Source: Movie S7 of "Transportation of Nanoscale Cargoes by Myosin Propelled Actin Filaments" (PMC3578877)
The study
The authors use a cell-free in vitro motility assay. Heavy meromyosin (HMM, a rabbit fast-muscle myosin II fragment) is adsorbed to a coated glass surface, and rabbit muscle actin filaments are placed on it with ATP. They test how attaching cargoes of different size, along a filament or at its end, affects filament behaviour.

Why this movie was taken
It belongs to the end-attachment experiments. Filaments carry biotinylated CapZ, a protein that caps the actin plus end; streptavidin-coated quantum dots (emission about 605 nm) bind to it. Filaments are also labelled with Alexa-488 phalloidin. One greyscale panel: the TRITC filter shows quantum dots, the FITC filter shows whole filaments. Recording starts with TRITC, switches briefly to FITC, then returns to TRITC. HMM incubation 120 µg/ml; A60 solution (60 mM ionic strength, 1 mM MgATP). Epifluorescence or TIRF is not specified for this movie. 5 frames per second, real time; field 85 × 85 µm; scale bar 10 µm; no printed clock.

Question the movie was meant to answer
How do CapZ-attached quantum dots and the actin filaments behave on the HMM surface with ATP present?

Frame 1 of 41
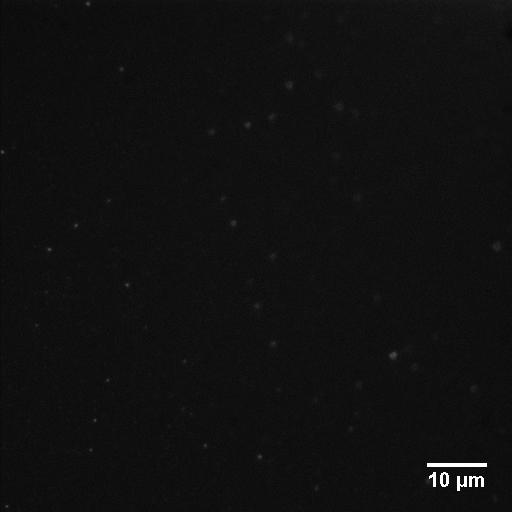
Surface-bound HMM is the motor in this cell-free system. Each head binds actin, swings on releasing its hydrolysis products, then detaches when it takes up fresh ATP, so many heads together propel a filament over the glass. Because myosin II steps toward the actin plus end, and here the motors are fixed, a filament normally glides with its minus end leading. CapZ holds the plus end, so its quantum dot should ride at the tail as a towed cargo. In similar assays at 1 mM ATP, fast-muscle HMM drives filaments at several µm per second. The experiment asks whether the cargo end still travels with a moving filament, or whether the dot anchors it or impairs the motors.

At this moment only the cargo is visible: a few dozen sparse, separate quantum dots mark candidate capped plus ends, while the filaments go undetected through the TRITC filter. The wider, fainter spots toward one side are probably out of focus rather than larger clusters. The dots' uneven brightness could reflect blinking, focus or different numbers of dots per spot. One frame cannot show whether a dot is towed, stuck to the surface, or bound to CapZ without a filament; displacement and the FITC view must separate these.

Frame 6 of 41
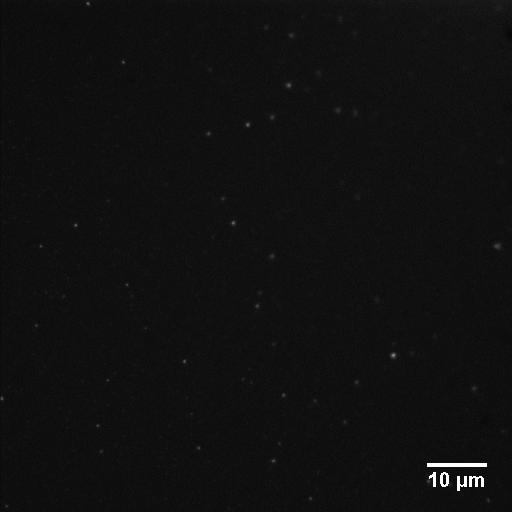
HMM is probably already propelling filaments that carry quantum dots at their capped plus ends. Over about one second, roughly ten dots travel persistently by about 1–2.5 µm. One near the lower edge advances in the same direction in every frame, covering about 2.4 µm. Neighbouring dots head in different directions, which argues against buffer flow or stage drift, and such steady paths do not look like diffusion. These dots are therefore probably towed cargo, moving somewhat more slowly than the several µm per second mentioned earlier. Temperature, strongly bound inactive heads or non-specific sticking could explain that, and this view cannot separate them.

Many other dots, including the brightest, stay put. They may be stuck to the glass or HMM without a filament, or mark stalled filaments. Several stationary dots dim and recover in place, consistent with blinking. The broad spots have tightened since the start, supporting the earlier view that they were out of focus.

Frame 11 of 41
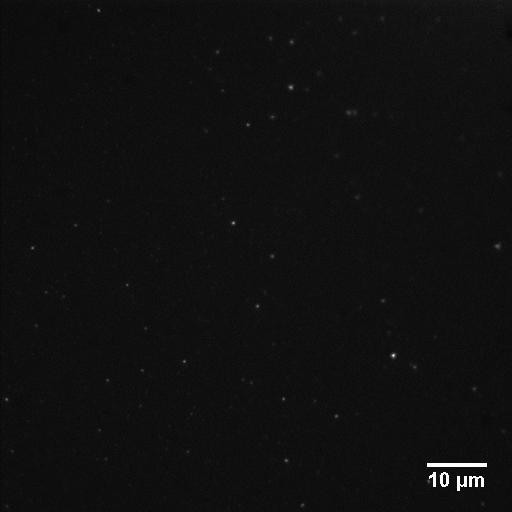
HMM keeps propelling filaments, and the cargo ends keep following. A second stretch of steady travel suggests that the CapZ–quantum dot link survives continuous pulling. Over about one second, around ten dots move 1–2 µm along smooth, independent paths. Near the lower edge, one covers roughly 2.2 µm while others advance about 1.7–1.9 µm on different headings.

A few dots creep only about 0.5–1 µm, so speeds vary between probable filaments. Viscous drag on the cargo is a poor explanation for slow gliding. At 1–2 µm/s, a dot some 20 nm across should feel far less than a thousandth of a piconewton, whereas one myosin head produces piconewtons. Non-specific sticking, strongly bound inactive heads or temperature are likelier.

The brightest dot and many others remain fixed, consistent with surface adsorption or stalled filaments. Some spots vanish or appear in place, probably by blinking, so a disappearance does not show cargo release. Only the FITC view can confirm that filaments are attached.

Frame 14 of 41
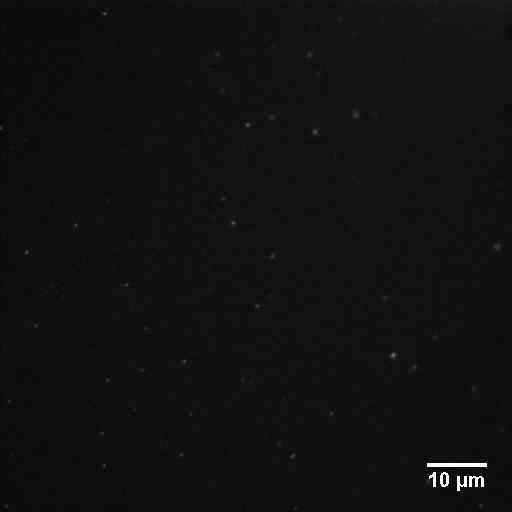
HMM keeps the cargo ends moving at about the same pace. In 0.6 s several dots advance 1.1–1.3 µm on separate headings, about 2 µm/s, while slower ones cover 0.6–0.9 µm. Near the lower edge, a dot again moves 1.3 µm. No obvious stall appears among these towed dots, so end-bound cargo does not visibly halt them here.

In the upper half, a moving dot closes a gap of about 1 µm and overlaps a neighbour, probably as one filament crosses another's path. Nothing yet shows a lasting join.

A bright dot nearby moves about 0.4 µm in one frame, then is gone in the next, when a similar dot appears roughly 8–9 µm away. Gliding there would require over 40 µm/s, far beyond this myosin's reach. Coincident blinking of two dots, or release and brief diffusion before re-sticking, could explain it; these frames cannot distinguish them. The stationary dots, including the brightest, remain in place.

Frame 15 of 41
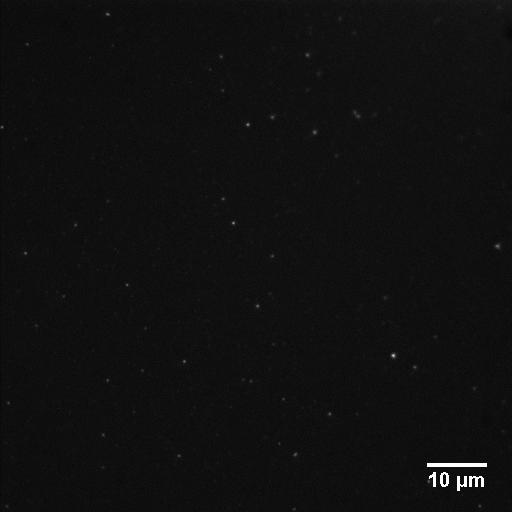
HMM is still propelling the probable filaments, with no visible pause in the tow over this 0.2 s. Two dots near the lower edge, about 20 µm apart, each advance roughly 0.5 µm but on nearly opposite headings, as expected if each filament's own polarity sets its direction. Others move only about 0.3 µm, giving roughly 1.5–2.5 µm/s overall. One near the upper edge covers about 0.6 µm, but a single step this short is too uncertain to count as acceleration.

In the upper half, a merged spot now resolves into two dots about 0.8 µm apart. If this is the pair that overlapped earlier, it favours passage without joining, though sharper focus here may also help to separate them.

The brightest dot and its near neighbours stay fixed, so their sharpening reflects focus rather than motor activity. A few faint dots brighten or dim, probably by blinking. Attached filaments remain unconfirmed.

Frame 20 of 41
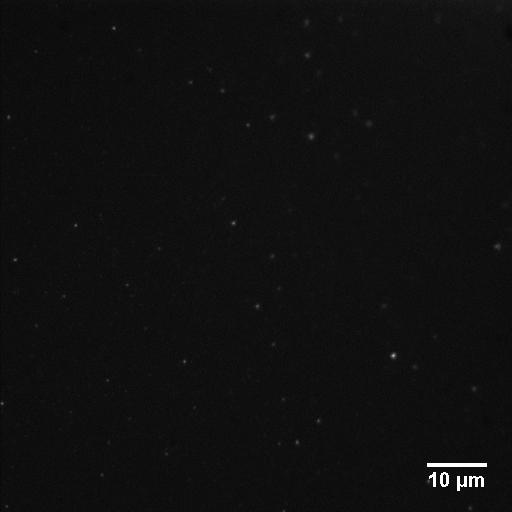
HMM keeps propelling the probable filaments through a brief loss of focus. Nearly every dot fades partway through this second, and the brightest spreads into a faint halo before the fixed dots return in place, so this is neither mass cargo release nor the FITC switch. Dots that can be matched across the gap lie farther along: several gained about 2–2.5 µm on different headings, including two near the lower edge at about 2.1 µm each. That fits uninterrupted gliding at about 2 µm/s, although the path was unseen for a moment.

The crossing in the upper half is now clearer. One member of the pair stayed put while the other moved about 2.2 µm, leaving them nearly 3 µm apart. The moving cargo end evidently passed the stationary dot without being captured.

Speeds still differ: one bright dot in the upper half gained only about 1 µm, perhaps held back by strongly bound or damaged heads. The filaments themselves remain unseen.

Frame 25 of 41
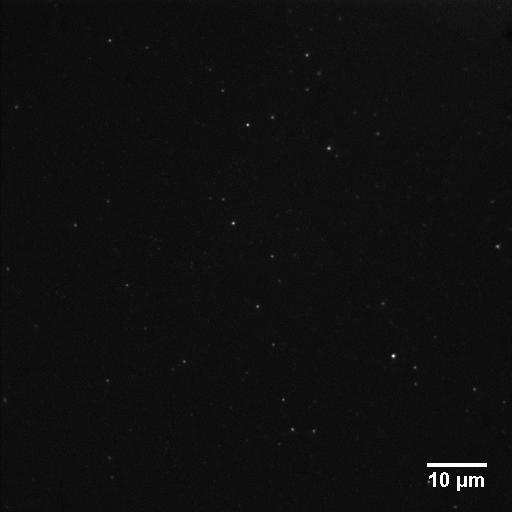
HMM keeps most of the moving cargo ends gliding. Over about one second, dots near the lower edge advance 1.9 and 2.2 µm in nearly opposing directions and pass about 3.5 µm apart without interacting. Others in the upper half cover about 2.2–2.3 µm on their own headings.

The slow bright dot in the upper half behaves differently. It stays nearly still for one frame, leaps about 3 µm within 0.2 s, then barely moves for 0.6 s. At roughly 15 µm/s, that is too fast for the steady gliding seen here. Its elongated image just before and after the leap suggests movement during exposure. This is the dot that appeared when another of similar brightness vanished 8–9 µm away, so one particle hopping twice now looks likelier than two dots blinking in coincidence. Probably its grip on the surface broke, it diffused briefly, and it re-stuck. A pinned filament end springing free is also possible, though less easily for the longer hop. Intermittent sticking may explain its slow creep better than damaged heads.

The stationary dots hold their places, and the filaments remain unseen.

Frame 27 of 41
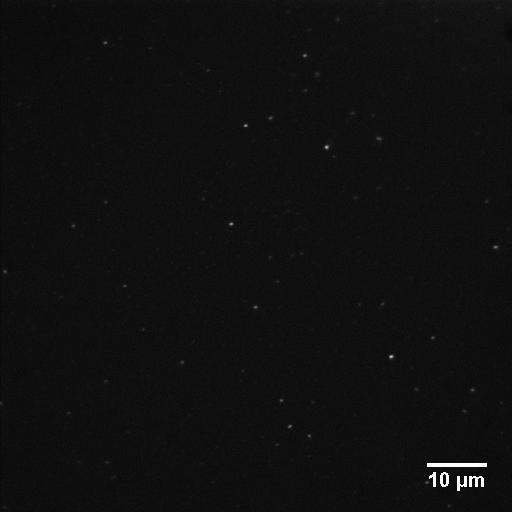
HMM continues to propel the probable filaments, but not all the displacement here is motor-driven. In the last 0.2 s, fixed and moving dots alike shift about 0.4 µm the same way, and several images are slightly stretched along that direction. A common step like this means the stage or optics moved, perhaps jolted as the filter began to change, although the field still shows only quantum dots.

With that shift removed, several cargo ends still advance on their own headings: about 0.9–1.0 µm in 0.4 s for the fastest (roughly 2.3–2.5 µm/s), and about 0.6 and 0.8 µm for the two near the lower edge that recently passed each other. A bright dot in the upper half gains only about 0.3 µm against its fixed faint neighbour, consistent with a partly stuck or slowly pulled end.

Some faint dots dim or vanish, probably through blinking or motion blur, so cargo loss cannot be inferred.

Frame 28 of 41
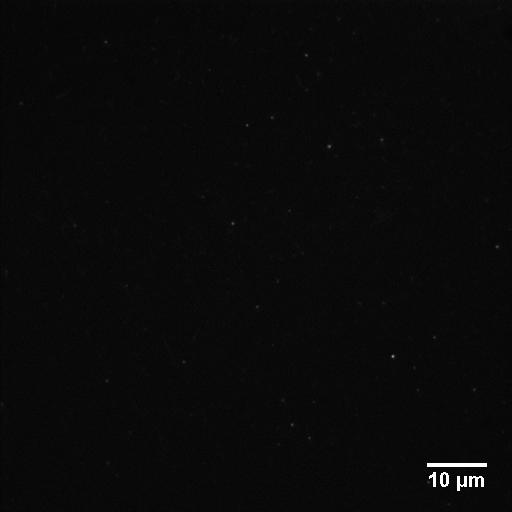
HMM probably goes on propelling the filaments while detection changes over. Nearly all the quantum dots dim together within 0.2 s, and the background darkens too. Independent blinking or cargo release would not do that, so the filter is probably partway through its change, which supports the earlier guess about the jolt.

Fixed dots shift back together by about 0.25 µm, undoing most of the previous jump, as expected of an optical or mechanical disturbance rather than flow. With that removed, two cargo ends near the lower edge still advance roughly 0.3 and 0.5 µm on nearly opposing headings, and another near mid-field gains about 0.4 µm. These steps are close to the resolution limit, but fit continued gliding at about 2 µm/s. One cargo end near a side edge, which had been gliding at about 2 µm/s, gains only about 0.1 µm, so its tow may be catching on the surface.

A few very faint, elongated traces now appear. One, about 2 µm long, lies beside a dim dot near the upper edge, as a filament with a capped end might. They could be the first Alexa-488 phalloidin signal, but are too weak to confirm attachment.

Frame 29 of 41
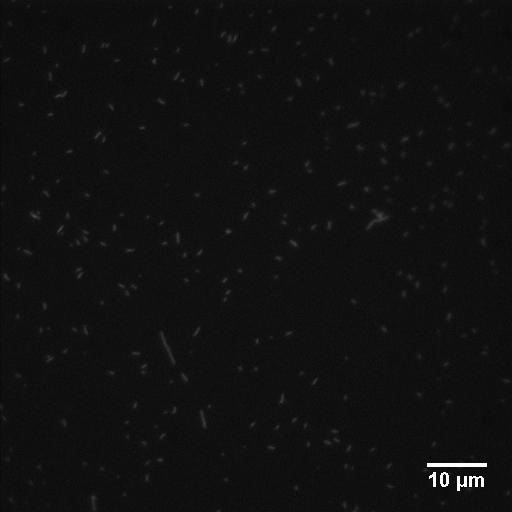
The motors' tracks are now visible: the filter has switched to FITC, and Alexa-488 phalloidin reveals roughly 260 actin filaments where there were only a few dozen quantum dots. Most filaments therefore probably carry no detectable cargo, through missing CapZ, missing dots or dots in a dark state. Most are only about 0.6–1.8 µm long, with a few of 3–6 µm. CapZ can nucleate many short filaments, and shearing or motor-driven breakage can also shorten them. Even 1 µm of actin should reach enough HMM heads for gliding on a dense surface.

Of a dozen dots tracked as moving just before the switch, most have a filament within about 0.8 µm, including the two passing near the lower edge. Nearly all of these filaments lie farther along the dot's heading, which favours towing from the rear, though a single view cannot exclude chance overlap. The brightest fixed dot has no filament within 4 µm, so surface adsorption now looks likelier than a stalled filament. The faint traces seen 0.2 s ago match filaments here. A branched tangle is probably an actin aggregate. Gliding cannot be judged across this switch.

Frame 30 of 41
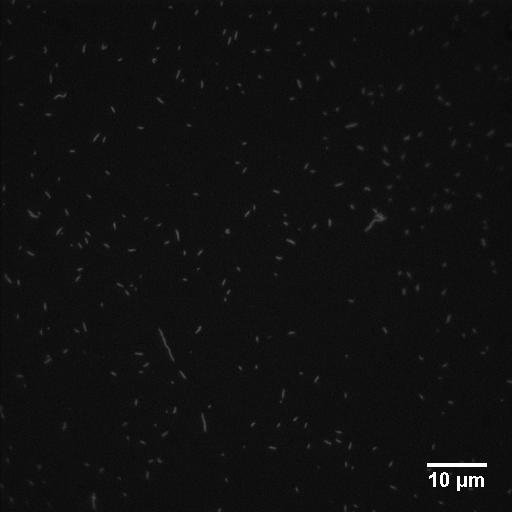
HMM is now seen propelling the actin itself. In 0.2 s many filaments slide roughly 0.3–0.55 µm along their own long axes, about 1.5–2.7 µm/s, while dozens of others hold still and headings are mixed, so stage drift is not responsible. The longest filament, about 6 µm, advances some 0.6 µm, and the short one just behind it follows the same heading. Another of about 3 µm slides in nearly the opposite direction. Mixed headings are expected when each filament's polarity sets its course.

Most filaments of 1–2 µm also move, so even they probably engage enough heads for propulsion, although they are generally slower than the longest. Their speed overlaps that of the moving dots, consistent with towing at little cost, though one step is too short to establish slowing by cargo.

Not all filaments advance clearly; some may be stuck. One of these, about 1 µm long, lies where a cargo end near a side edge slowed just before the switch, so that filament and its dot may have stalled together. The tangle's free tail creeps about 0.4 µm along itself, so motors may be pulling it too. The longest looks slightly wavy, probably reflecting thermal wandering of its leading end, now resolved by sharper focus. Plus ends remain unmarked in this view.

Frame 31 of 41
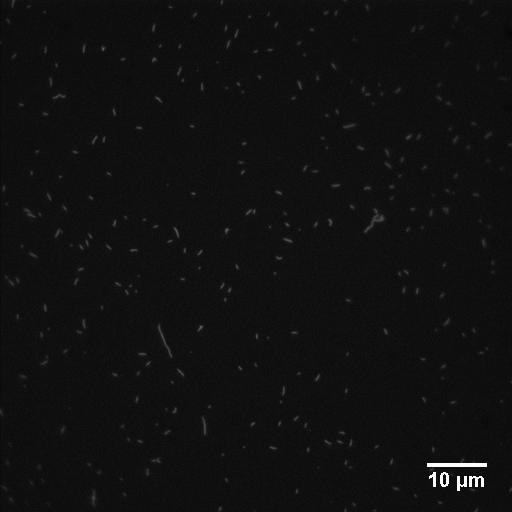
HMM keeps the actin sliding at a steady pace, so the previous step was not a one-off. The longest filament again advances about 0.6 µm in 0.2 s (roughly 3 µm/s), and the short one behind it covers about 0.5 µm on the same heading. The 3 µm filament moves about 0.6 µm the opposite way. Because the motors step toward the plus end, each filament's trailing end should be its plus end, where CapZ would sit.

The longest filament's waviness has largely smoothed out. A bend set by a wandering leading end should persist while the rest follows that track, so the earlier explanation looks weaker; slack between attached heads or image noise is likelier.

Near one side, an apparently hooked filament resolves into one that slides away and a short spot left behind. They probably only overlapped, though breakage is possible. Several other filaments barely move, consistent with sticking or opposing pulls. The tangle's tail again creeps, by about 0.3 µm, so it is not fully anchored.

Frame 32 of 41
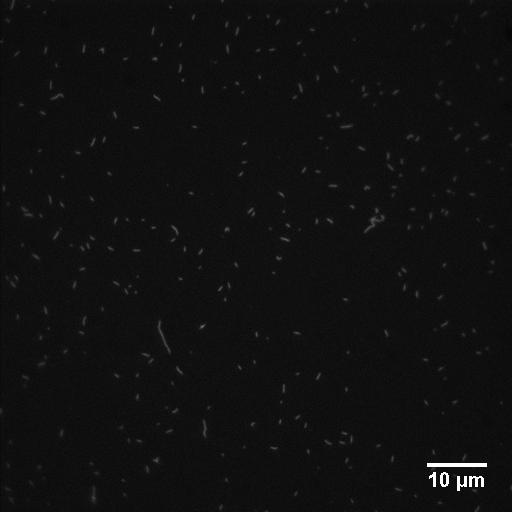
HMM keeps sliding the actin, and one filament shows how the motors let its course change. The longest filament's front advances about 0.65 µm and its rear about 0.55 µm in 0.2 s, a third step near 3 µm/s with no visible break. Its leading micrometre now veers by roughly 25–30°, starting about where the tip lay before, while the rear still follows the old line. In motility assays, the free tip ahead of the foremost bound head fluctuates thermally until new heads capture it, so this is probably steering. That revives tip wandering as a source of bends, and if it is right, the following actin should pass through this turn.

A shorter filament mid-field also curves as it advances. The filament trailing the longest one moves about 0.5 µm, and the 3 µm filament covers about 0.5–0.6 µm the opposite way. The tangle's tail moves little in this step, while its loop becomes clearer and changes shape, probably because motors are pulling on parts of it. Cargo ends remain unmarked.

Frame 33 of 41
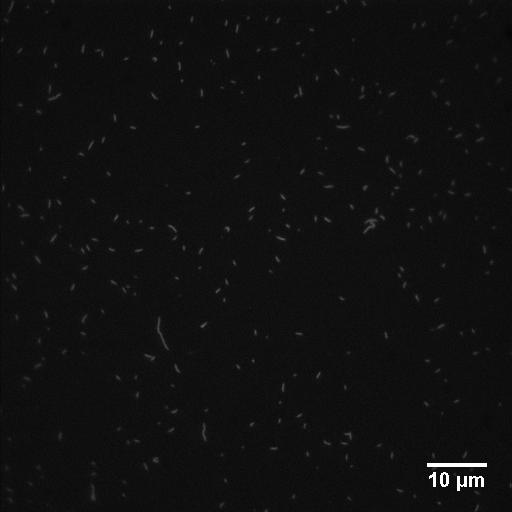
HMM carries the longest filament through the turn its tip made, as predicted if motors captured the tip on a new heading. Front and rear advance about 0.65–0.85 µm in 0.2 s. The bend stays near the same place on the surface, while the redirected leading part lengthens from just over 1 µm to about 2 µm. Heads ahead of the bend therefore probably hold the new path, and the following actin slides into it.

The short filament behind moves about 0.4–0.5 µm, and the 3 µm one about 0.5–0.6 µm the opposite way. Elsewhere, two short filaments meet or overlap, too briefly to show joining.

Filament paths can now be compared with the dots. Seven of a dozen cargo ends moving before the switch line up closely with a filament gliding on a similar heading, its centre 0.2–0.8 µm ahead of where the dot should be, as expected for plus-end towing. The approximately 1 µm filament at the slowed dot near a side edge has not moved, so that cargo and filament probably stalled together.

The tangle's tail creeps slightly while its loop opens and one side becomes a separate short filament. Motors may be unwinding loosely held filaments, or a passing filament may have closed the loop by overlap.

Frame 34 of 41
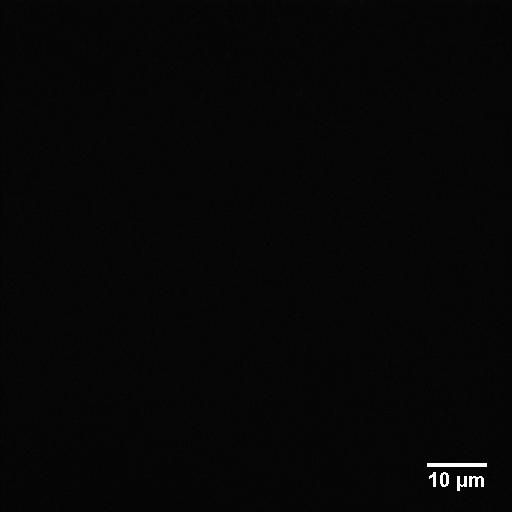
HMM is probably still sliding the actin, but neither filaments nor cargo can be detected at this moment. Gliding filaments, stalled ones and the tangle all vanish together within 0.2 s, and the background darkens too. Detachment, breakage or bleaching should not remove everything at once, and phalloidin-stabilised actin would not depolymerise that fast. The light path is therefore probably blocked as the filter returns to TRITC.

This ends about a second of direct actin observation. About 70% of the filaments that could be followed moved faster than 1 µm/s, mostly at 1.4–2.7 µm/s, with the longest near 3 µm/s; about a fifth hardly moved. If motion continues unseen at that pace, each moving filament should gain about 0.3–0.6 µm per frame.

The returning quantum dots offer a test: a towed dot should reappear near where its filament's trailing end would have arrived, while adsorbed dots should return to their old places, allowing for any filter offset. The longest filament's tail is a useful place to check, although it may carry no dot.

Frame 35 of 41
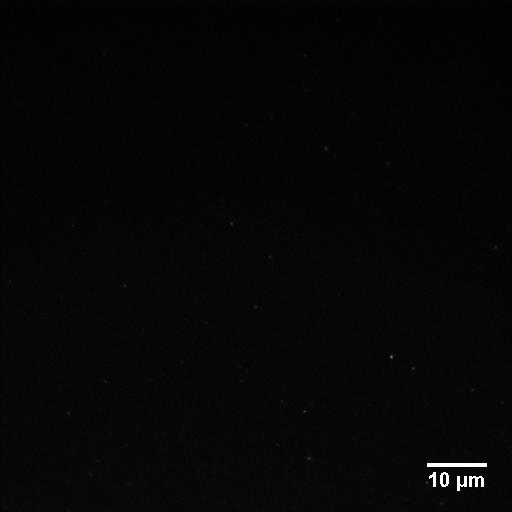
Quantum dots are again detectable on the HMM surface, so a detectable population of cargo has come through the interval of actin imaging. About two dozen separate points appear where the last frame was blank, with no filament-shaped signal, as expected if the TRITC filter is moving back into place. They are still dim, so the light path is probably only partly open. Dots that seem missing may simply be too faint or blinking, and cannot be counted as released.

The brightest point, with a fainter one about 4 µm away, is probably the adsorbed dot seen earlier. The dot near a side edge that slowed before the switch also reappears where it stopped, on the site of its motionless filament.

The proposed test gives its first answers. Near the lower edge and in the upper half, two dots reappear on the paths of filaments that were gliding at about 2 and 3 µm/s, each in line with the tow followed before the switch. Those dots therefore probably stayed on their filaments. No clear dot appears near where the longest filament's tail should be, so it probably carries none, although this view is faint.

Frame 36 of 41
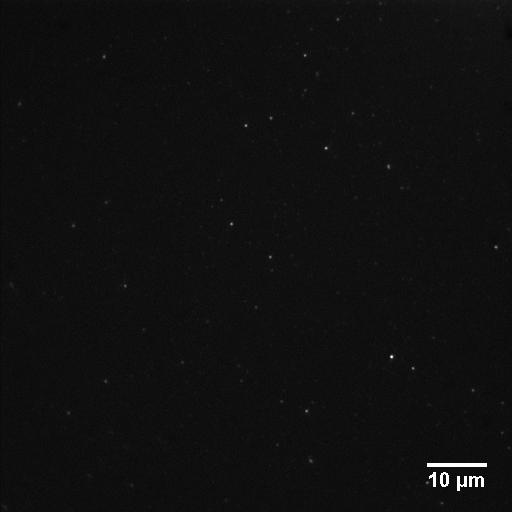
HMM is again seen moving cargo ends, so the CapZ–quantum dot links on these filaments apparently held through the interval of actin imaging. In 0.2 s several dots move about 0.3–0.5 µm (roughly 1.5–2.5 µm/s), including one near the lower edge and one in the upper half. The brightest dot, its neighbour and many others hold position to within about 0.1 µm, which rules out a stage shift. One moving dot in the upper half is stretched along its path, as expected if it travelled during the exposure.

The movers' headings are widely spread, so flow cannot explain them, and their speed matches both the earlier towing and most of the filament sliding.

Quantum dots reappear across the field as TRITC detection recovers, supporting the view that those missing 0.2 s ago were mostly too faint rather than released. The stretched dot lies about 0.6 µm behind the projected centre of a filament some 1.4 µm long that was gliding the same way, near its trailing end. No dot is found at the projected tail of the longest filament. The pairings remain indirect, since filament and dot are not clearly imaged together.

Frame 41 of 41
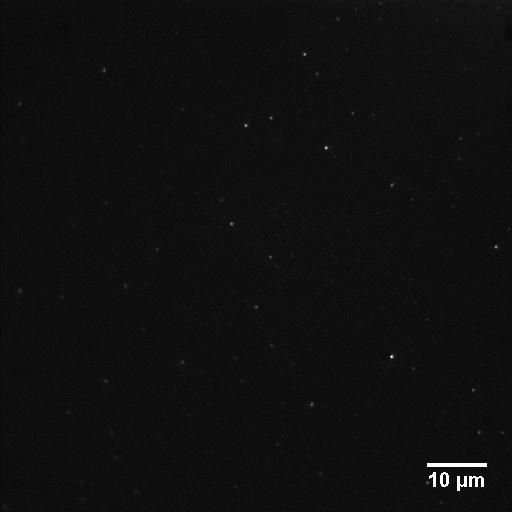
HMM keeps most cargo ends gliding to the end of the recording, so the CapZ–quantum dot links on these filaments probably withstand continued towing. Over 1 s, a dot in the upper half advances about 3.1 µm in nearly even steps, one near the upper edge covers about 2.3 µm and one near the lower edge about 2.8 µm. A neighbour in the lower half travels only about 1.4 µm, slowing in the last 0.4 s, on a heading roughly 130° from the fastest dot. Such divergent headings again rule out buffer flow.

The fastest dot continues the path and speed of a filament about 1.4 µm long that was seen gliding at nearly 3 µm/s, so a small end-bound cargo need not slow gliding, and the earlier slower dots need not reflect cargo drag. Towing is not always sustained: the dot near a side edge that stopped before the filter switch is still motionless, at the place where a roughly 1 µm filament sat still. A dead head or sticking of dot or actin could hold it. Transient sticking or inactive heads could also explain the slowing neighbour.

The brightest dot and many others stay fixed, probably adsorbed. Several faint ones dim or appear in place, as blinking would produce. No mover is seen shedding its dot.

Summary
Surface-bound HMM heads hydrolyse ATP and pull actin filaments over the glass. Myosin II steps toward the plus end, so filaments should glide minus end first, with any dot on plus-end CapZ towed behind. From 0 to about 5.2 s (TRITC), a minority of the quantum dots moved steadily at about 1–2.5 µm/s on independent headings, while many stayed fixed. A brief focus loss around 3–4 s did not interrupt this travel. A common shift at 5.2 s, largely reversed at 5.4 s as the field dimmed, came from the stage or optics and the filter change.

From 5.6 to 6.4 s (FITC), roughly 260 mostly short filaments appeared. About 70% of those that could be followed slid lengthwise, mostly at 1.4–2.7 µm/s; about a fifth hardly moved, and a tangle crept and loosened. The longest filament, near 3 µm/s, turned and its body followed. After a blank frame at 6.6 s, dots returned and several kept moving until 8.0 s, the fastest at about 3 µm/s. The brightest dot stayed fixed throughout, apart from the shared shift.

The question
The movie largely answers it. HMM propels most filaments (frames 29–33), and a subset of quantum dots moves persistently in different directions at similar speeds (frames 6–27 and 36–41). Dot and filament paths join across the filter switch: of twelve moving dots followed to the switch, seven lined up with a filament gliding on a similar heading, and in all seven its centre lay ahead of the dot, whereas displaced positions gave almost no matches. Two dots could be followed onto a filament and back to a dot. End-bound dots are therefore very probably towed near the trailing end.

Towing is not always sustained. One dot gliding at about 2 µm/s near a side edge stopped by frame 28 and stayed put to the end, with a motionless filament of about 1 µm at the same place.

Many other dots stay fixed. None of 35 followed before the switch had actin on it throughout frames 29–33, so most are probably adsorbed to the surface rather than stalled filaments. Attachment to the plus end itself remains inferred. Slowing by cargo cannot be excluded without matched cargo-free controls, although moving dots and filaments had similar speeds.

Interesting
1. The longest filament's tip veered at 6.2 s, and by 6.4 s its body was sliding through the same bend. Heads ahead probably captured a fluctuating tip. I am fairly confident, from one filament. Test: vary HMM density; sparser heads should leave a longer free tip and give more winding paths.

2. One bright dot probably hopped twice: about 8.5 µm between 2.2 and 2.4 s, then about 3 µm between 4.0 and 4.2 s, creeping between hops and staying put afterwards. In frames 29–33 a tiny, motionless actin spot lay at its resting place. It may have broken free, diffused and re-stuck, or been released by a pinned filament. Confidence in the cause is low. Test: image both colours simultaneously at higher speed, with stronger surface blocking.

3. Longer filaments moved faster. Moving filaments under about 0.9 µm had a median near 1.7 µm/s, those of 1.3–1.8 µm about 2.4, and the longest, about 6 µm, about 3. Many of the shortest barely moved. Short filaments may meet too few heads for continuous propulsion, or be held by a single dead head. Confidence is moderate, since the view lasted under a second. Test: measure speed against length at several HMM densities; the difference should shrink as heads become denser.

